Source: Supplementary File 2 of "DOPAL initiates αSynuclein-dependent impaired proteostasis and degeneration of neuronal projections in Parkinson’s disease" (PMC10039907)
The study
The authors ask how DOPAL, a reactive dopamine metabolite, affects the protein alpha-synuclein in neurons, including its location, movement and clearance.

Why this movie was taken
It belongs to a pulse-chase pair, neurons without and with 100 µM DOPAL. From the order in the text this is most likely the untreated control, but no label confirms it. Primary rat cortical neurons express alpha-synuclein-TimeSTAMP-YFP-miniSOG. A 4 h pulse of 1 µM BILN-2061 makes only alpha-synuclein produced during the pulse fluorescent (green, YFP); the drug is then washed out and imaging starts. The paper measures cell bodies and small peripheral puncta, which it treats as synapses. Single panel, live confocal z-stacks (1 µm steps, 40X objective), per the methods every 30 min for 18 h at 37 °C. The clock (bottom left) runs from 0 to about 1 day, which does not match 18 h, so exact frame times are uncertain. The coloured bar at bottom right is labelled Time. No scale bar.

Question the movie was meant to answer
How does the fluorescence of the labelled alpha-synuclein change over time in cell bodies and in peripheral puncta?

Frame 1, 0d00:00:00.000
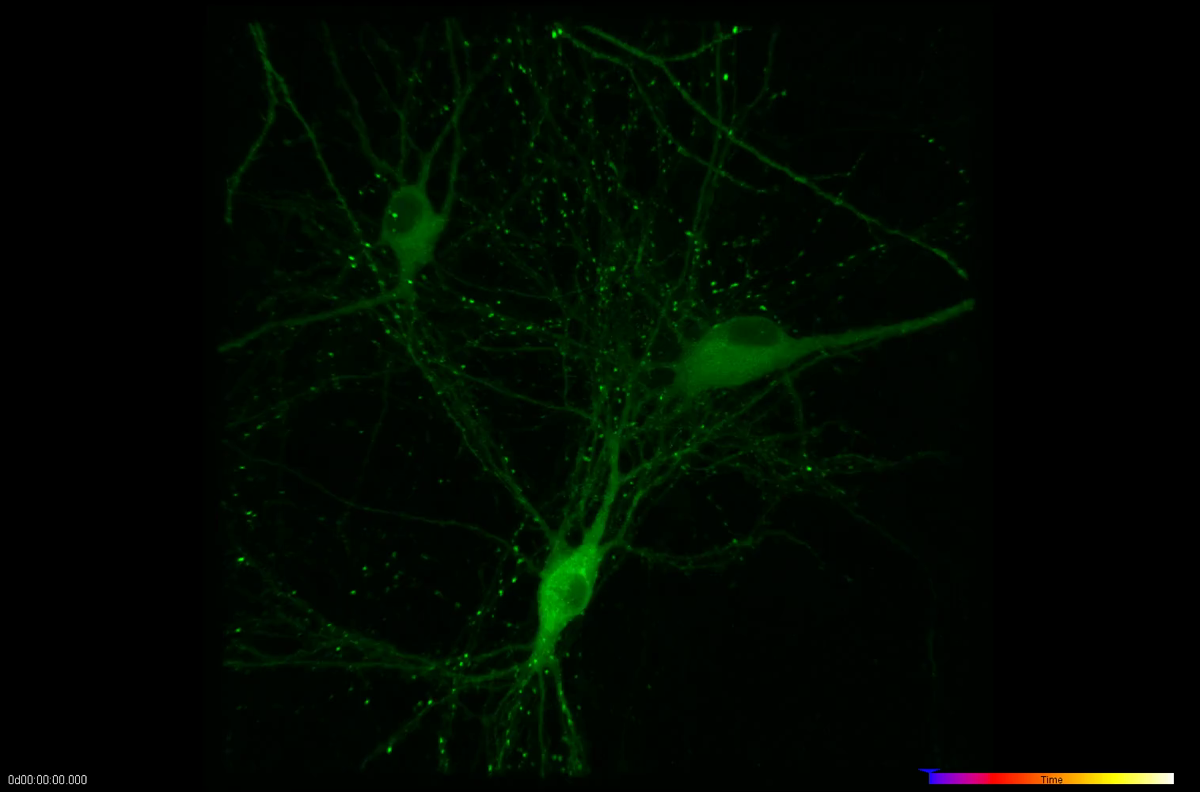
These cultured rat cortical neurons make alpha-synuclein in their cell bodies and distribute it through their neurites. From other work, it is a small, largely soluble protein that binds curved, acidic membranes, concentrates on presynaptic vesicles, travels along axons mostly by slow transport, and is degraded by proteasomes and lysosomes.

Normally the TimeSTAMP protease cuts itself out of each new copy, leaving it dark; BILN-2061 blocks this, so YFP forms only on copies made during the pulse. After washout, the labelled cohort should only move, spread or be degraded, although late YFP maturation or residual drug could add signal early. The paired movie asks whether DOPAL alters that fate.

At the start of the chase, the cohort already occupies both compartments. Three neurons hold it diffusely in cytoplasm and thick, probably dendritic processes, with dimmer nuclei, probably because the bulky fusion enters them poorly. The lowest neuron is brightest and has granules around its nucleus, suggesting higher expression plus some vesicle-bound or aggregated protein. Many bright puncta lie in rows along fine neurites, as expected of presynaptic boutons, though without a synaptic marker some could be transport packets or degradative organelles. Labelled protein has thus probably reached terminals during the pulse.

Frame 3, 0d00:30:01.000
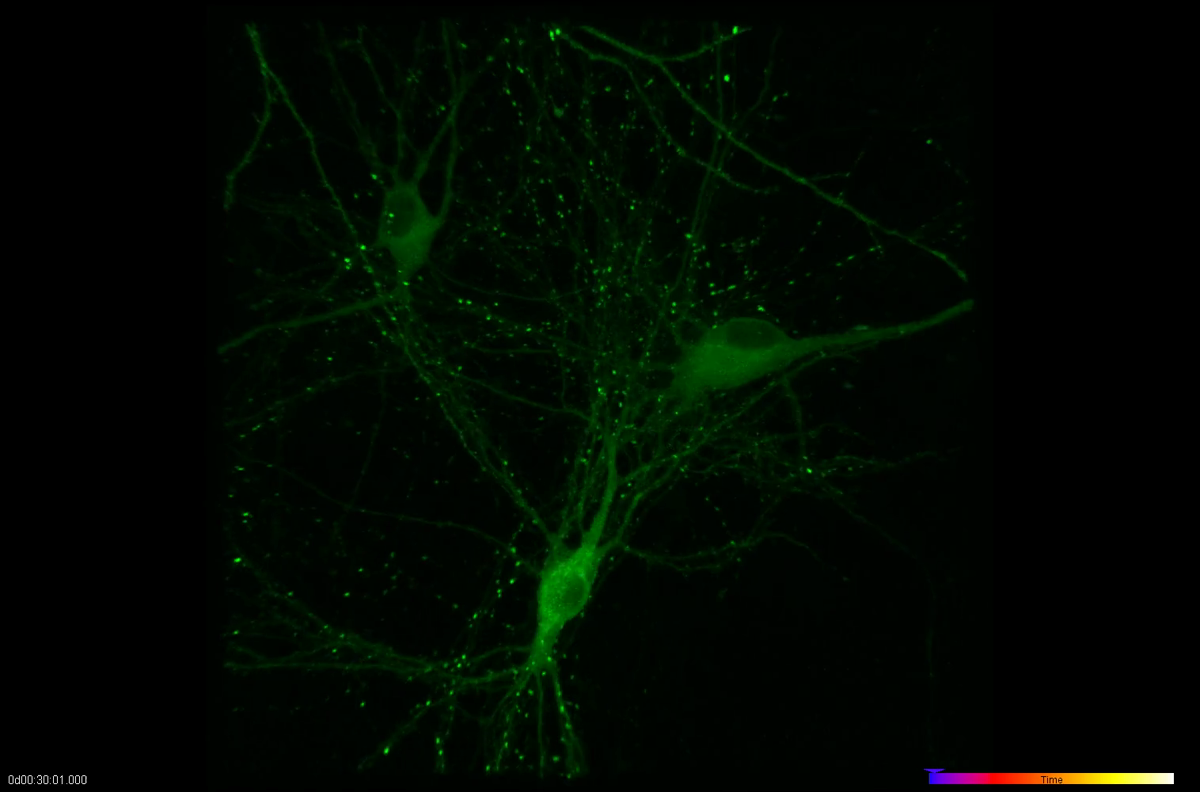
Over this first half hour, the neurons already begin to lose diffuse labelled alpha-synuclein from their cell bodies, while the peripheral pool stays put. The lowest and brightest soma loses about a fifth of its signal and the other two 10 to 15%, with the thick processes following. That could be the start of diffuse protein leaving by export or degradation, but one step could also reflect bleaching. No burst of late YFP maturation or leftover-drug labelling is evident. The lowest neuron keeps its perinuclear granules, so that pool outlasts this interval.

The rows and clusters of puncta along fine neurites keep their arrangement and, on balance, their brightness, including the group beside the largest cell body. Fast axonal cargo would travel far in this time, so most of these puncta are probably anchored sites such as boutons rather than moving packets, though stationary degradative organelles remain possible. A fixed punctum need not hold fixed molecules: in other work, part of the synaptic alpha-synuclein exchanges with a time constant of 2 to 3 minutes (PMC8569944).

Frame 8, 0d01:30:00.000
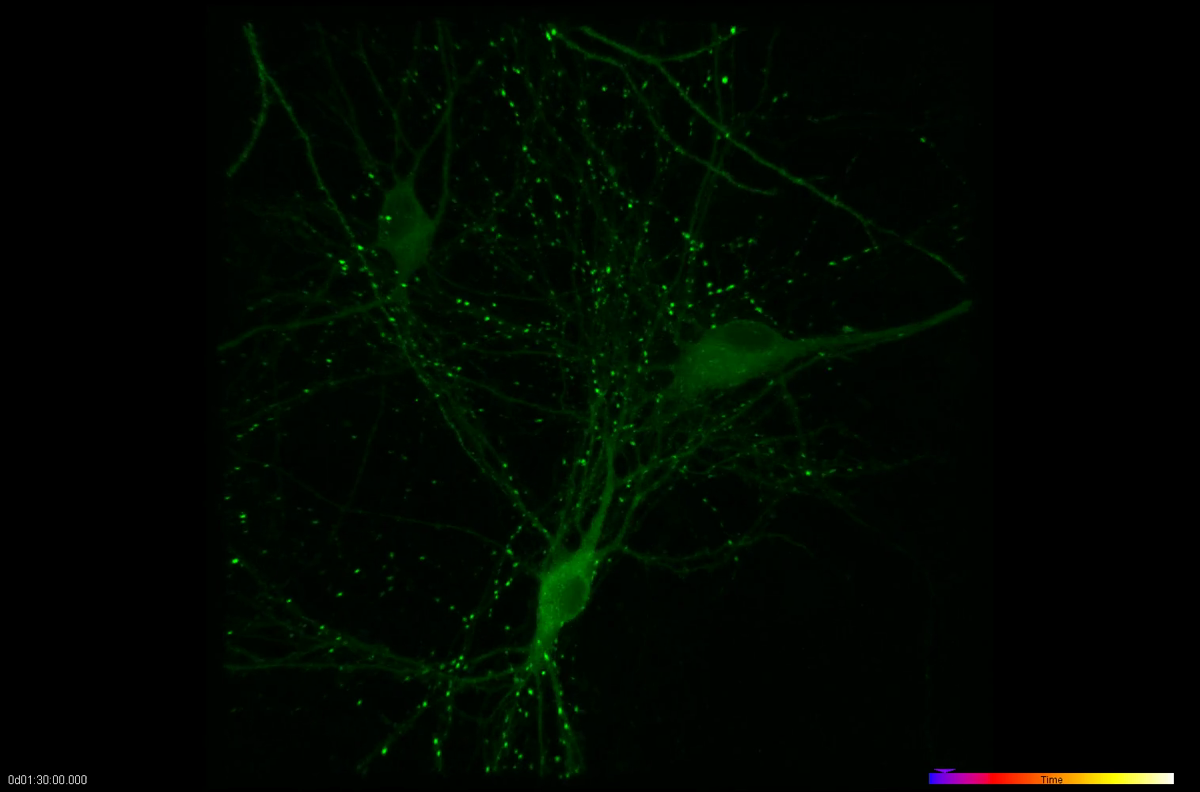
The neurons are now losing labelled alpha-synuclein from their cell bodies while their peripheral puncta gain it. All three somata and several thick processes dim stepwise, each soma losing roughly a fifth to a quarter of its signal in the hour, yet many puncta along the fine neurites brighten, typically by about a fifth. Bleaching cannot raise the puncta, though it could add to the somatic loss. The opposite trends fit export of the diffuse cohort into axons and capture at boutons, probably by vesicle binding, with degradation running alongside and no new labelled copies replacing the loss. The movie cannot trace protein from a given soma to a given punctum, and part of the apparent gain may be puncta showing up better as the cytoplasm around them fades.

The perinuclear granules of the lowest neuron become fainter and fewer. They are therefore probably not a stable aggregate, and more likely a membrane-bound or trafficking pool that turns over. The rows of puncta keep their arrangement, strengthening the case for anchored sites.

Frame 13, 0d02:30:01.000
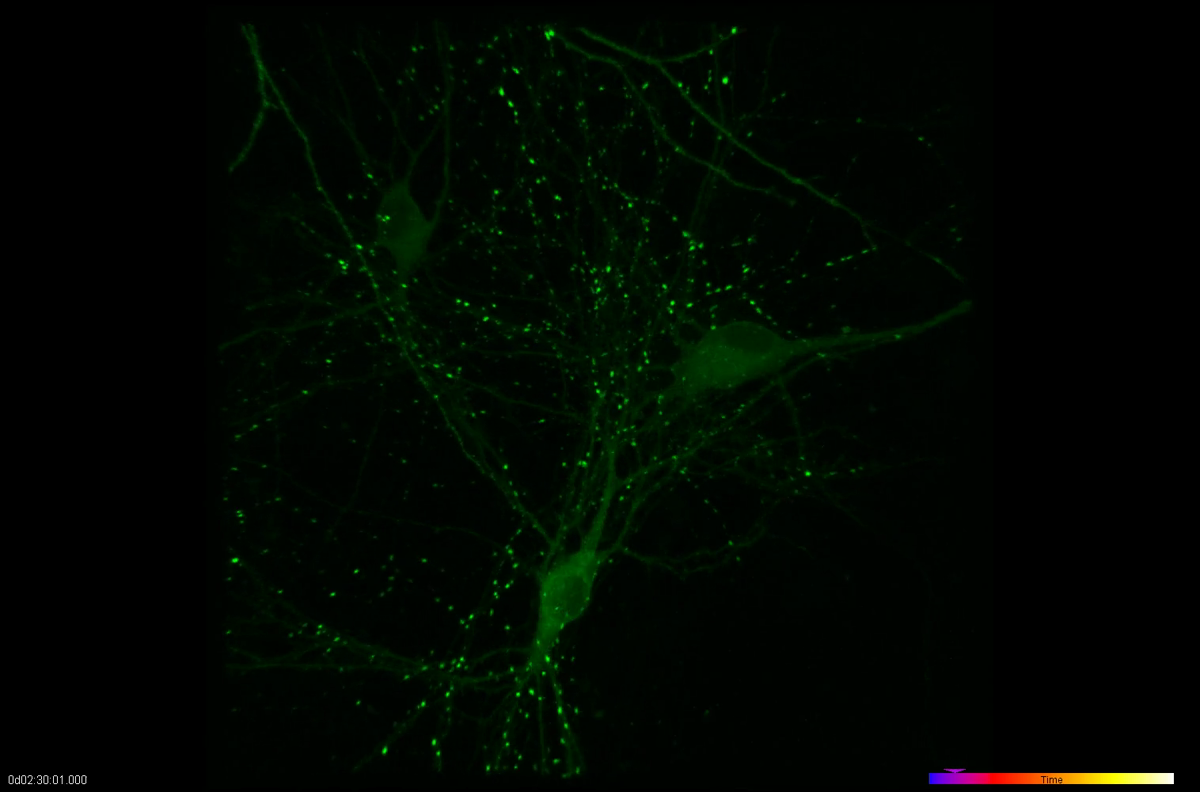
The neurons keep draining labelled alpha-synuclein from their somata while the peripheral pool holds. All three cell bodies dim again, in two similar steps, and the lowest neuron's thick processes fade with its soma. The missing protein is therefore not accumulating in those proximal processes; it is probably entering axons, being degraded, or both. In other work, alpha-synuclein is a long-lived protein (PMC12346604), so loss within hours hints at export, though this tagged fusion may turn over faster and bleaching may contribute.

Puncta along fine neurites mostly keep their positions and brightness, now standing out against dimmer shafts, as expected if vesicle binding retains protein at boutons. The lowest neuron's perinuclear granules are barely distinguishable, which fits a pool that turns over. Fine dots over the largest soma could be boutons contacting it or internal vesicles newly exposed by the fading cytoplasm.

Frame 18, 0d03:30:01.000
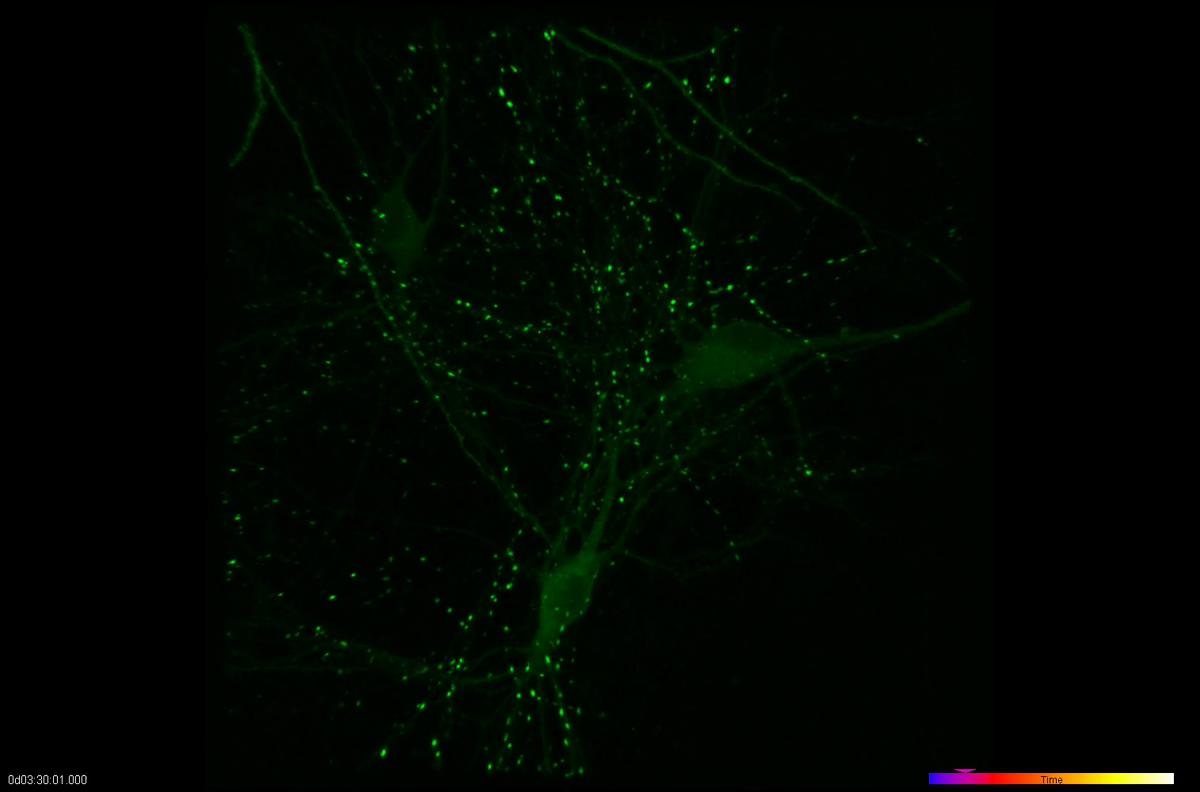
The neurons continue to clear labelled alpha-synuclein from their cytoplasm. All three somata dim over both half-hour steps, losing another fifth to a quarter, and now hold roughly 35 to 47% of their starting signal. The lowest neuron's thick branches and the fine process curving away from it fade too, yet puncta on that process remain. Loss of the soluble pool with retention at local binding sites, probably vesicle clusters in boutons, would explain this. Not all processes keep pace: the thick ones at the upper edge fade only slightly near that edge, while the far end of the long one reaching toward the right fades more, so supply or turnover probably differs along and among them.

In the largest neuron the nucleus remains darker than the cytoplasm, though by less than at the start, because the cytoplasm has drained toward the low level seen over the nucleus. The remaining label is thus still mostly outside the nucleus.

Most puncta rows hold their places, with a few members brighter or dimmer. With no clear overall gain in this hour, the somatic loss cannot be equated with delivery to boutons; degradation and bleaching remain possible contributors.

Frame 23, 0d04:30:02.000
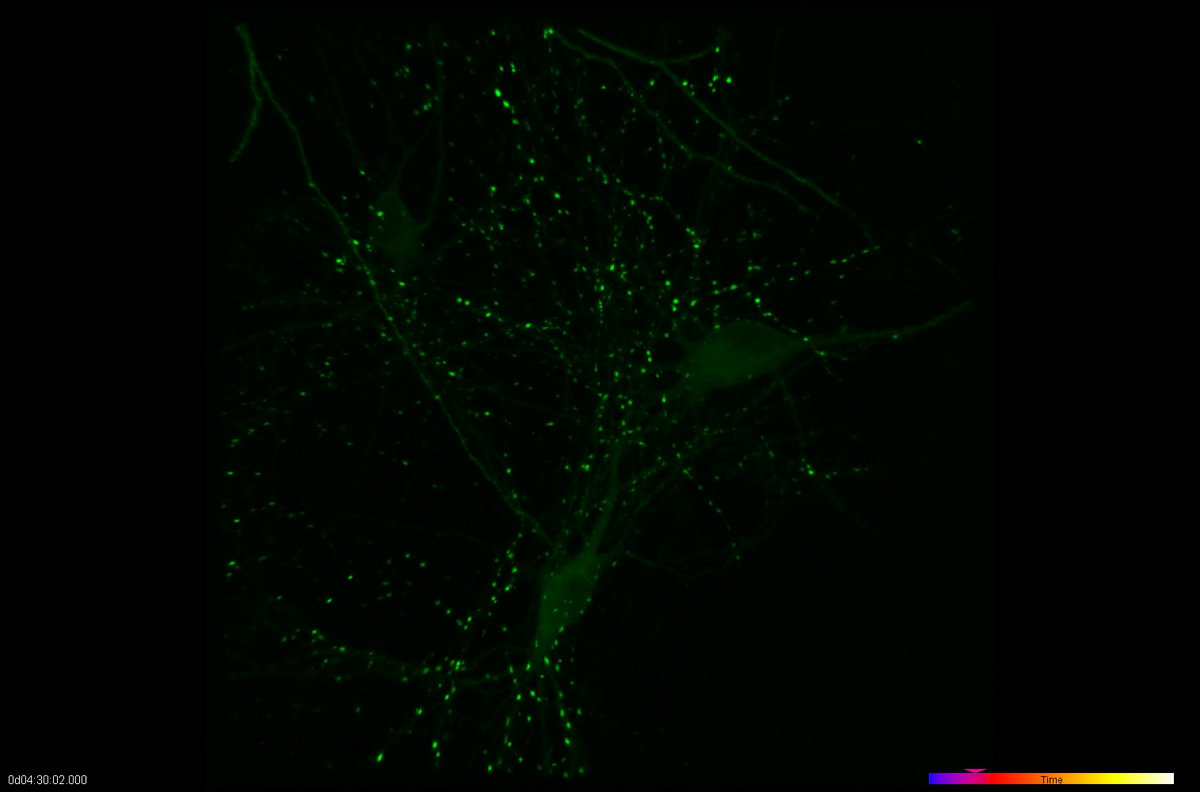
The neurons go on losing soluble labelled alpha-synuclein in smaller absolute steps but at a nearly constant fraction, about 20 to 30% per hour, as first-order clearance of a shrinking pool would give. All three somata dim further, as do the lowest neuron's branches and the largest neuron's thick process. The thick processes at the upper edge also fade, especially toward their far ends, so their pool is draining too. The largest neuron's nucleus is still darker than its cytoplasm, so what remains is mostly cytoplasmic.

Most bouton-like puncta keep their places, but individual ones diverge: a bright one beside the lowest neuron's ascending branches nearly disappears in the last half hour, while most neighbours persist. A mobile packet leaving, a site releasing its protein, or a focal change could each explain that. Several sparse puncta also weaken, so retention at these sites looks slower to decay rather than permanent.

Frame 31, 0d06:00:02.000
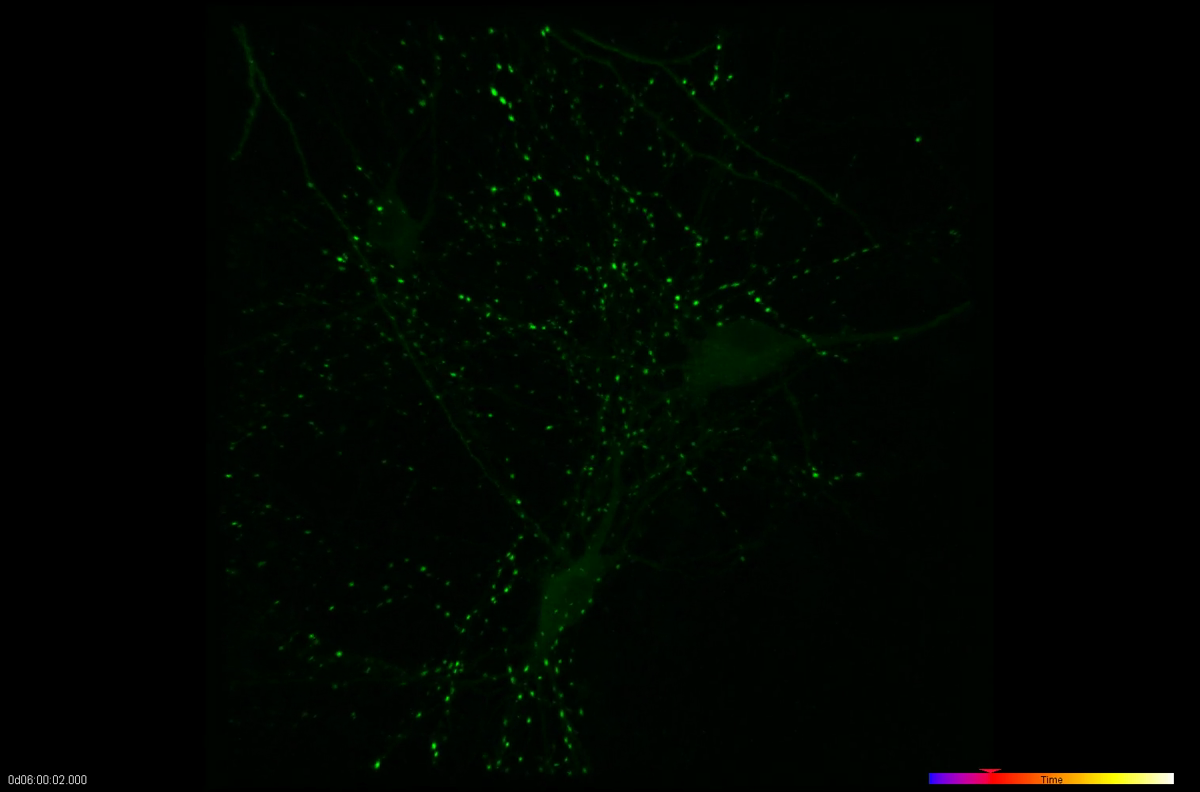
The neurons continue to empty the soluble labelled alpha-synuclein from soma and thick processes, without a new phase. The three cell bodies dim by about another fifth, each reaching roughly 20 to 30% of its starting signal, with the upper left one the faintest. The lowest neuron's ascending trunk and the long diagonal process also fade, leaving the dots along the latter more distinct than its shaft. That process may therefore carry boutons from other axons along its surface, as dendrites do, though internal vesicles would look similar.

Small dots over the lowest soma keep roughly the same arrangement at successive half-hour steps while its cytoplasm fades. Such stability favours synaptic contacts on its surface over mobile vesicles, but without a synaptic marker lysosomes remain possible.

The peripheral puncta largely hold their rows but now begin to lose label overall: many in the central field weaken, while a few, such as an isolated one at the far upper right, brighten. Exchange and turnover probably differ between sites, with bleaching perhaps adding to the loss, and nothing here shows continuing net delivery to the periphery.

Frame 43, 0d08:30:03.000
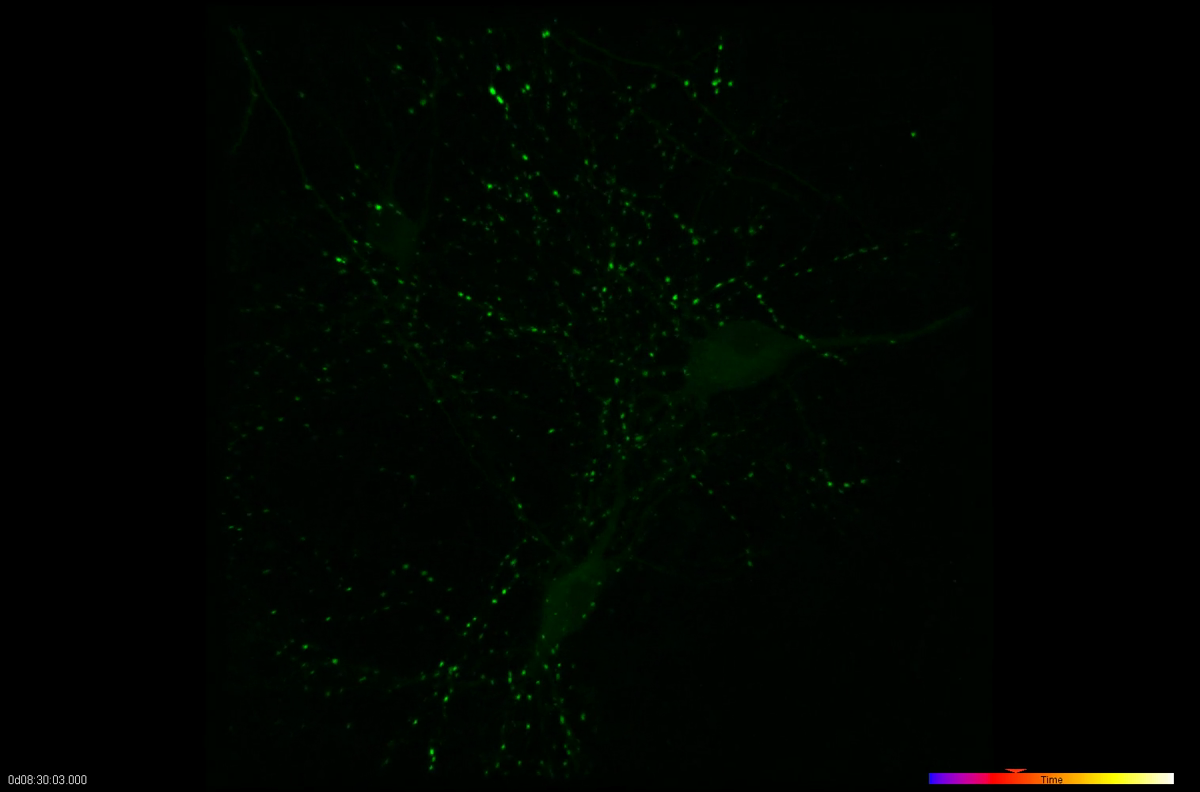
The neurons now lose labelled alpha-synuclein from the periphery, while their somata nearly level off. Puncta fade gradually over successive half-hour steps, by a little over a quarter in total and at similar rates in the centre, on the left and below the lowest neuron, yet the rows stay recognisable. The anchored sites therefore probably persist while their labelled content falls, through exchange with a depleted axonal pool, local degradation or both. If somatic export fed these sites earlier, that supply may now be too small to offset loss, though bleaching would also dim them.

The two larger cell bodies change little and keep a darker nucleus, so what remains may be a slowly cleared cytoplasmic fraction, a low continuing supply of fluorescent copies, or partly autofluorescence. The thick processes at the upper edge and the long diagonal one almost vanish. Their thinner cytoplasm holds less label, so they can reach background while the somata sit on a residue. The puncta stay as compact as before, so a loss of focus is not the obvious cause.

The isolated upper right punctum fluctuates and ends slightly dimmer, so its earlier brightening was not good evidence of local gain.

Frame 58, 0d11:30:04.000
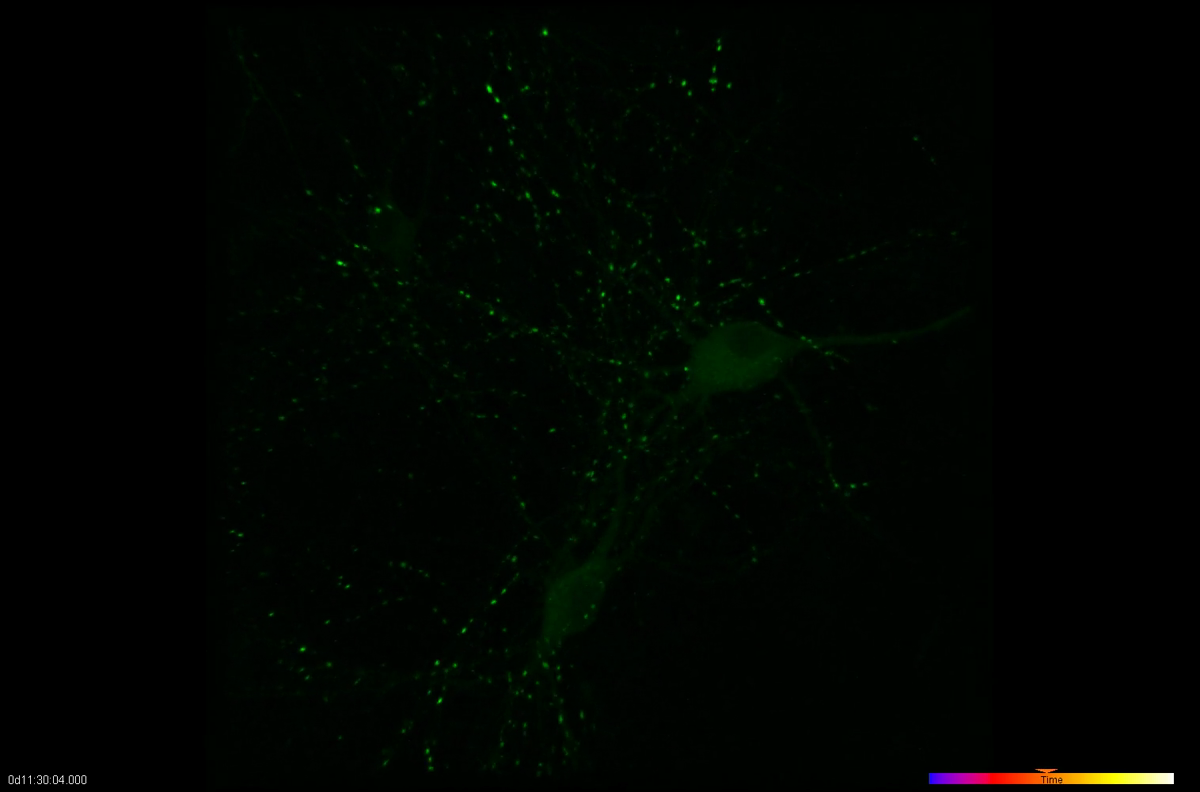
The largest neuron now reverses course and regains cytoplasmic signal, while the peripheral puncta go on losing theirs. From about 9.5 h its soma brightens at nearly every half-hour step, about 40% in all, and its two main processes become clearer with it. The lowest soma stays at its minimum until a marginal rise at the end, and the upper left one stays faint. A smooth rise through one cell's soma and processes suggests that this neuron is adding fluorescent protein, probably new copies that escape TimeSTAMP cleavage; in another system, neurons showed weak tag signal without the drug, from newly made protein not yet cleaved (PMC6310896). Return of old protein from neurites, rising autofluorescence or a slow focal drift could also contribute. The nucleus stays clearly darker, so the added signal is cytoplasmic, as expected of a bulky fusion, though cytoplasmic autofluorescence could look similar.

Peripheral puncta lose about another third of their summed signal across the field, yet most rows remain, as expected if anchored sites outlast much of their labelled content. Near the upper edge, the smaller member of a bright pair weakens and a few smaller puncta become clearer below it. Alpha-synuclein or vesicles may be redistributing along that axon, but focus could also reveal neighbouring boutons.

